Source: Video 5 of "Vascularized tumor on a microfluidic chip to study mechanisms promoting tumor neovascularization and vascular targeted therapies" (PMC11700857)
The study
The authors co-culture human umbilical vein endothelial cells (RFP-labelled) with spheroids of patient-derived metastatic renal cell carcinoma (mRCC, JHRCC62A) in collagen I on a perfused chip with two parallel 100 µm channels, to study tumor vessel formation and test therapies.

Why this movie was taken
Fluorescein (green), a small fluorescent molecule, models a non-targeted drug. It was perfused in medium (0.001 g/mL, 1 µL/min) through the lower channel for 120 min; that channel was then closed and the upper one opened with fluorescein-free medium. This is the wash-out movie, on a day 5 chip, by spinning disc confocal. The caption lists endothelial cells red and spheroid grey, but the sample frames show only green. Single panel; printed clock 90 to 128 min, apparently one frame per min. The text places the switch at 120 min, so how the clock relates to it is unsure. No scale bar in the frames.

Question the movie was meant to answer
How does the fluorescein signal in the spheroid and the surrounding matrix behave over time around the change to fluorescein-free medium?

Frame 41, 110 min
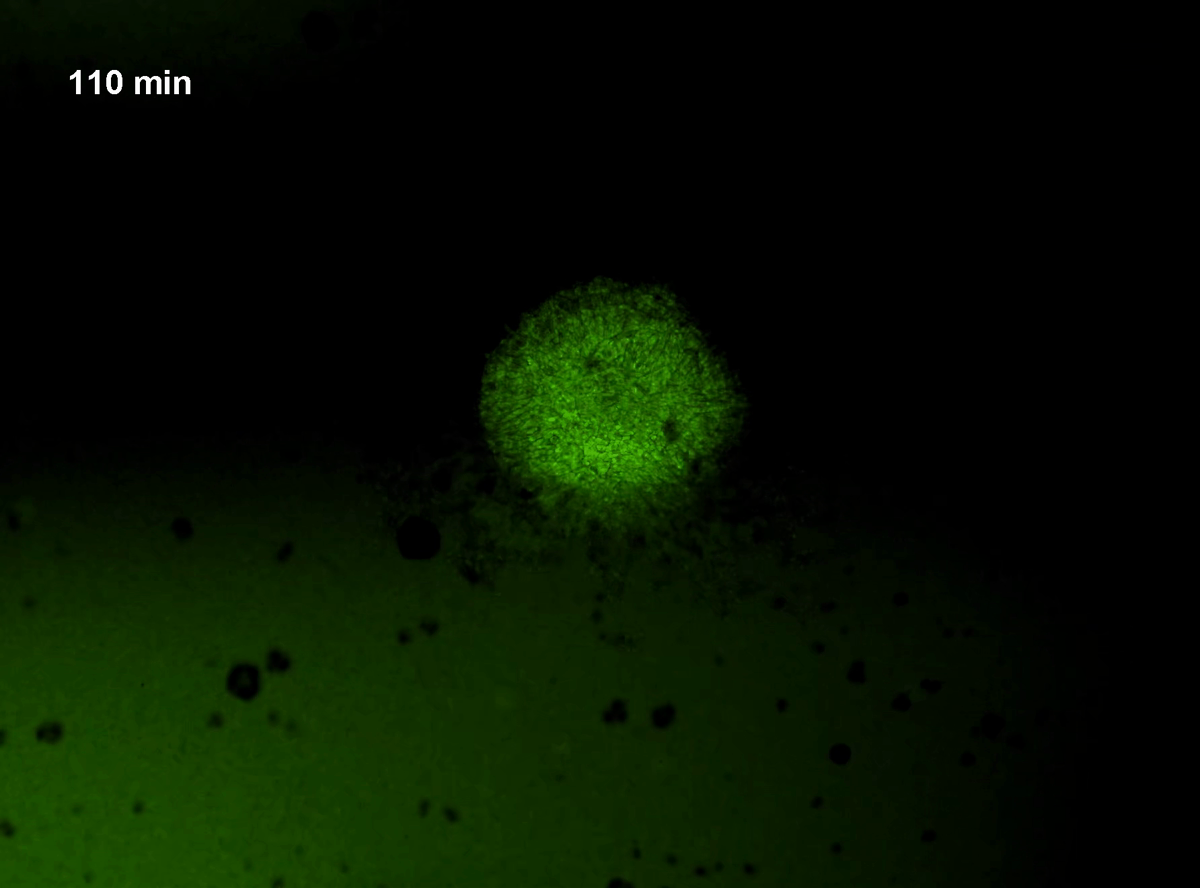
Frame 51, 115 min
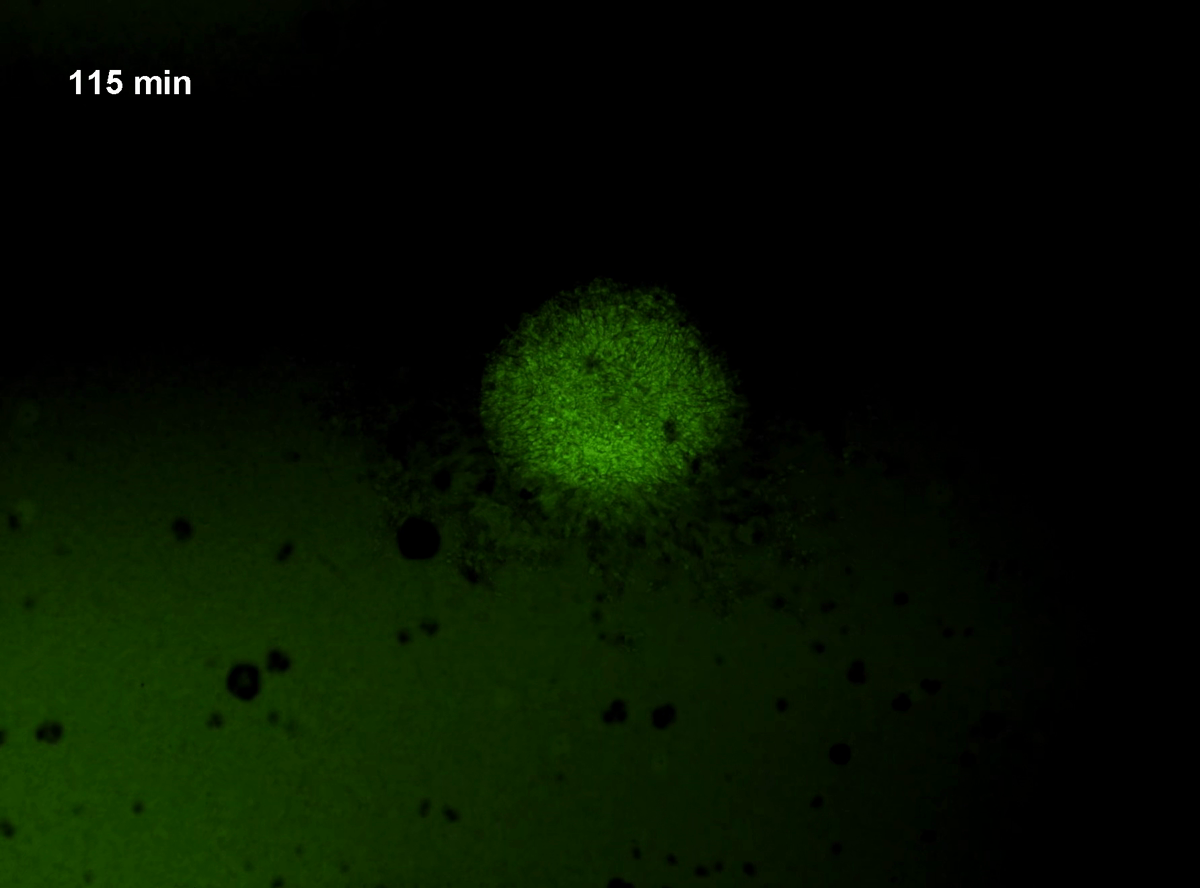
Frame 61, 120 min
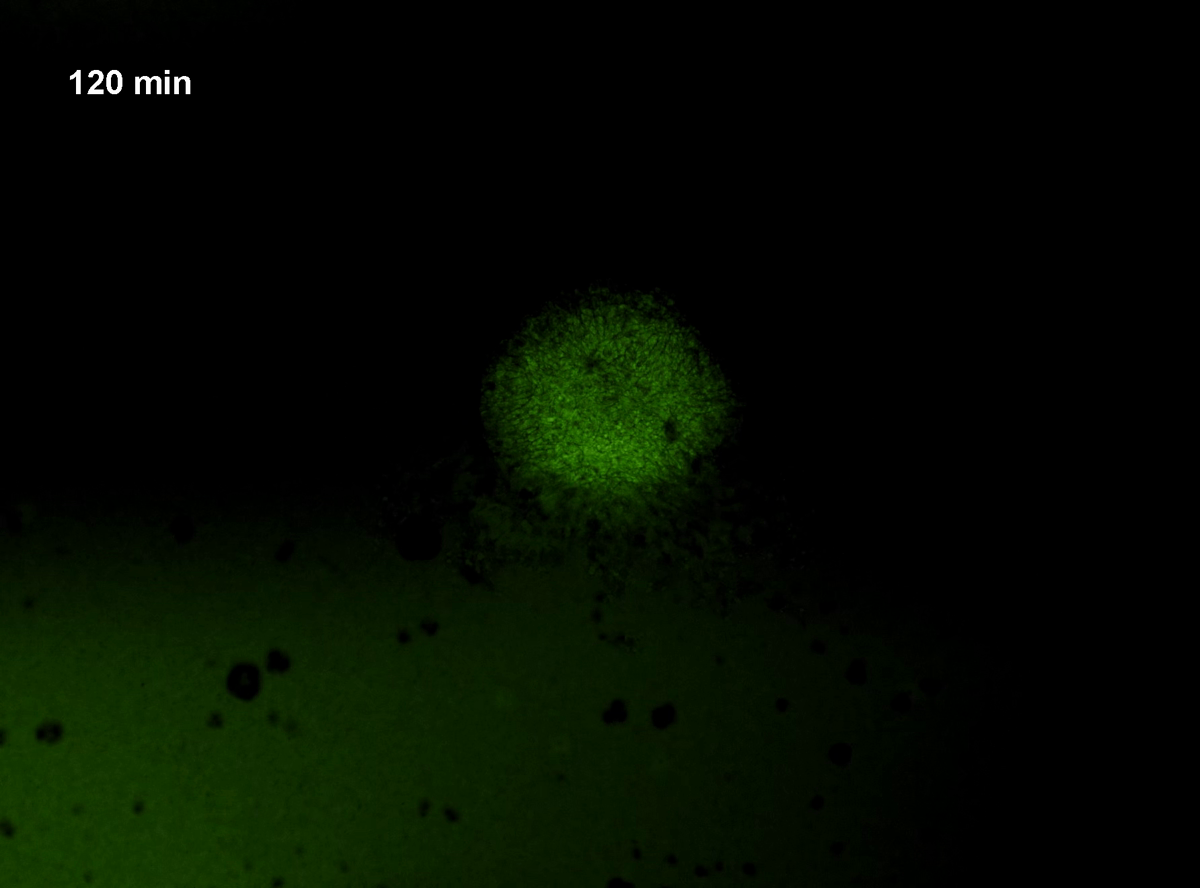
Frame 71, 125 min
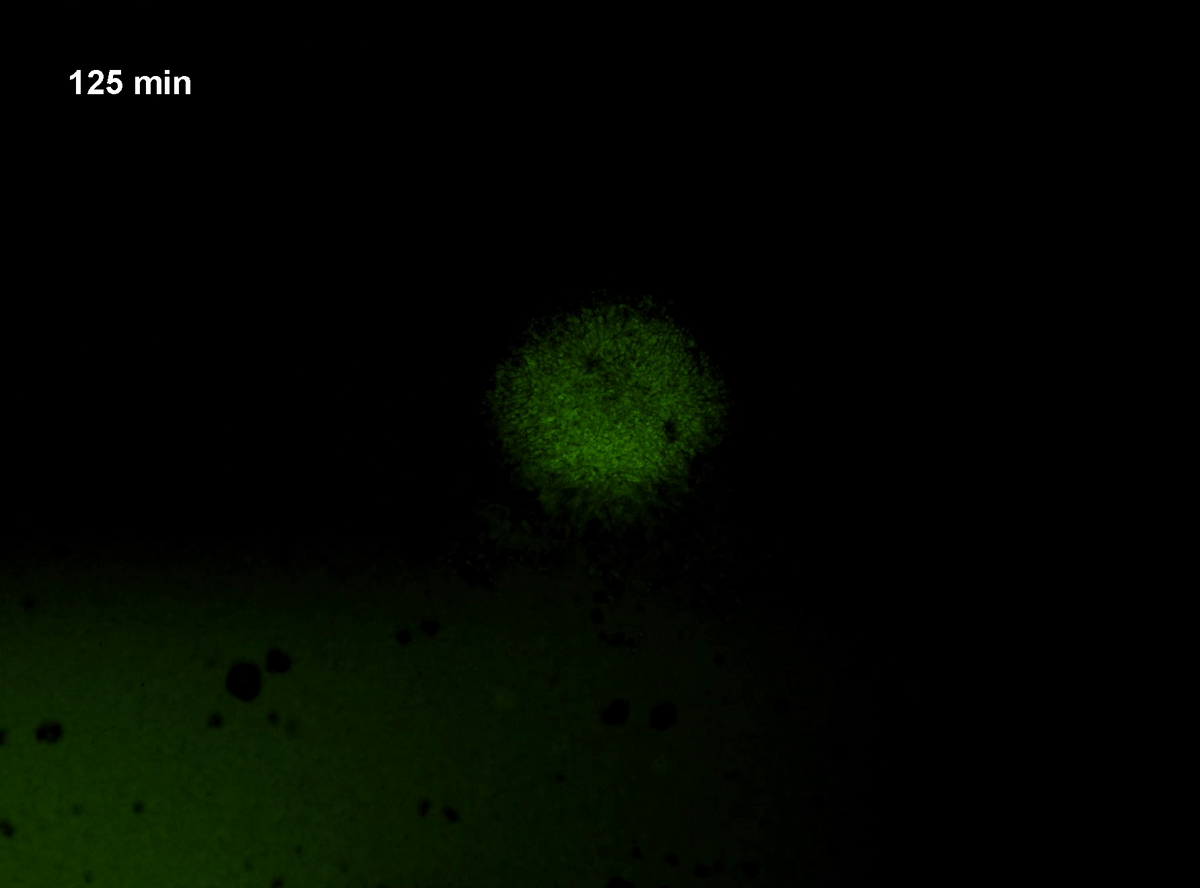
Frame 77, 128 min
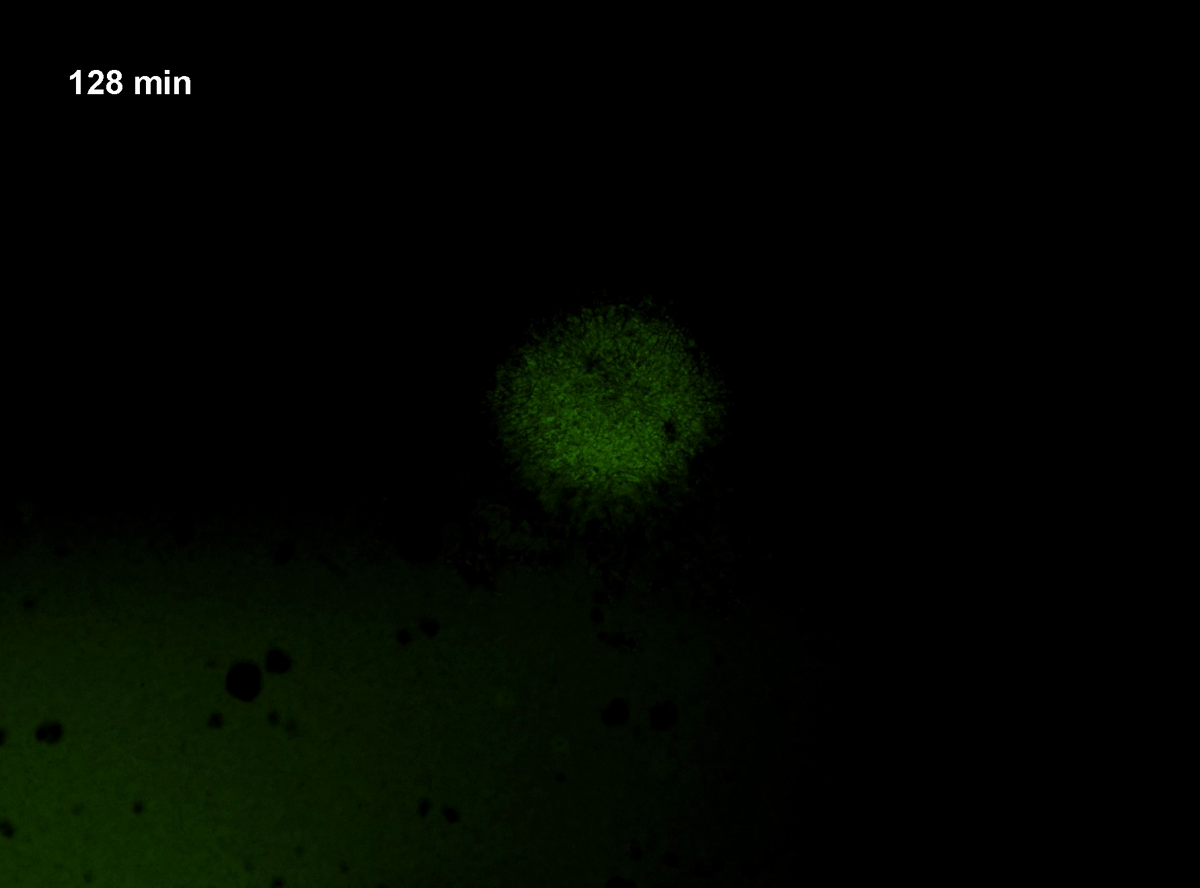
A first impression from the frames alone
The gel front reverses toward the tumor, holds, then retreats again during nominal wash-out. Seen: after steady retreat to 109 min, dye re-enters cleared gel from 110 min, nearly stops by 117 min, and is pushed back from 118 min. Its gradient softens and then sharpens while dark bodies stay in place and in focus. Known: pure diffusion to a constant sink does not reverse and re-sharpen a front. Inference: interstitial flow from the opened channel faltered and restarted, through the pump, a bubble, or changing vessel or gel resistance. Invading cells would be re-exposed to drug during wash-out.

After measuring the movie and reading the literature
Drug-model dye flowed back during wash-out
While one tumor chip was being rinsed, the fluorescent dye that stood in for a drug crept back through cleared gel beside the tumor for about eight minutes and was then pushed out again, most likely because the slow fluid flow through the gel stalled or weakly reversed.

What cannot be tested comes first: this is one event in one chip, with no pressure log and no second chip, so the cause is unknown and fluid flow is inferred from dye.

What is seen is firm. Fluorescein, standing in for a drug, was being rinsed out of collagen from the upper channel. The lower dye front withdrew until printed minute 109. In the next minute it moved back toward the tumor in 11 of 12 gel strips, on both flanks; the twelfth was too dim. It held at 116-117, and at 118 all 11 strips withdrew again. On the left the front went from y 529 to 396 and back to 578, with a slight third turn inward at the end. The image did not shift, and the lowest gel dimmed while gel nearer the tumor brightened, so it is not a lamp, display or focus change.

The likely reason is a stall or weak reversal of flow through the gel. Flow keeps a dye edge steep; diffusion softens it. The left edge softened in the pause and steepened again; the right softened but did not measurably re-steepen. A one-dimensional model without flow fits the pause badly, and one with weak backflow fits well. On synthetic data the same fit recovered plain stops in 3 of 3 cases and backflow in 2 of 2, which favours backflow. Against this, residuals are larger than in the synthetic cases, fitted parameters reach their limits, a gradient regression explained little, and right-hand retreats need no flow. Beyond the upper band dye loss slowed but dye did not come back, half of what a failing upper source predicts.

The wash-in movie of the same chip shows a similar reversal in 11 of 12 strips at about 23-36 min. Gel flow was unsteady in both phases.

For the tumor, dye loss stopped in the lowest spheroid tiles during the pause and resumed later, and slowed and resumed in all six lower tiles; the upper half shows no clear pause and rebound. That replaces my earlier view that the core was unaffected. Out-of-focus dye may add to the effect at the edge.

The paper states that the matrix was washed out after 30 min and shows stills and a ratio curve, without the reversal. In the movie, gel below the tumor is still 43 against 54 in the spheroid 30 printed minutes in, subject to the unsure clock.

Pressure-steered gradients in collagen are known (PMC7617951). This is a new case of known physics, useful as a warning about retention ratios. Inlet pressure logged with gel tracer beads would decide the cause.

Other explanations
1) Display, lamp or offset change: about 2%; regions move in opposite directions. A gain fit gave R2 0.88 left, but with negative gain plus an offset, which spheroid and black band contradict. 2) Stage or focus shift: about 2%; drift at most 0.1 px, no contrast step. 3) Flow stopped, diffusion alone (within the flow-change class): about 25%; predicts softening and ramp, but v=0 fits poorly where synthetic stops fit well. 4) Upper channel failed as clean source and sink (overlaps 3): a failing source predicts inward motion on the far side too; there the front stalled (y 68, 69, 67, 64 at 109-112) and never advanced, so this test came out half against. 5) Closed lower channel leaked a dye pulse: about 8%; the lowest gel kept falling, 75 to 54 grey from 109 to 117. 6) Cells changed vessel or gel resistance: about 3%; a step in one minute on both flanks, undone eight minutes later, is hard for cells; not tested.

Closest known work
Nearest opened: PMC7617951 (passages): advective-diffusive gradients in a collagen-gel chip set by small pressure differences between side channels, Peclet -10 to +10, pressure resolution below 10 Pa. Same: small cross-gel pressure differences shape a solute gradient in either direction. Differs: deliberate, chemokine, no tumor, no wash-out. PMC10539030 (passages): outlet pressure drifts under constant-flow pumping of collagen unless feedback is used. PMC7295764 (passages): tumor spheroids in collagen under 2 um/s interstitial flow. PMC9964747 (passages): bubbles perturb microfluidic culture flow. PMC10826459, PMC12715219: listing only. Left as new: one documented case of drug-model dye returning to gel beside a tumor during nominal wash-out, with clearance at the tumor's lower edge pausing at the same time. Seven searches found no such report; that is not proof of absence.

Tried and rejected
My first version said the spheroid core clears independently of gel flow. Withdrawn: the averaged core box looked steady (3.2, 3.7, 3.8 grey/min), but in 12 tiles all 6 lower ones slow in the pause and speed up afterwards, and 5 of 6 upper ones slow without clear rebound (1 speeds up); in the wash-in movie spheroid uptake also flattened during the withdrawal (19.8 to 21.0). My statement that the front re-steepens on both flanks was narrowed to the left. Gradient regression of the rate change failed. D and absolute velocity are not trustworthy. Retreat alone does not prove flow on the right. An unexplained larger spheroid drop at 108-109 (125.7 to 119.3) makes the 'before' slopes coarse. Fig 3G bumps could not be linked. Pixel size (about 1.1-1.2 um) is inferred from the Fig 3F bar. One script failed and was rerun.

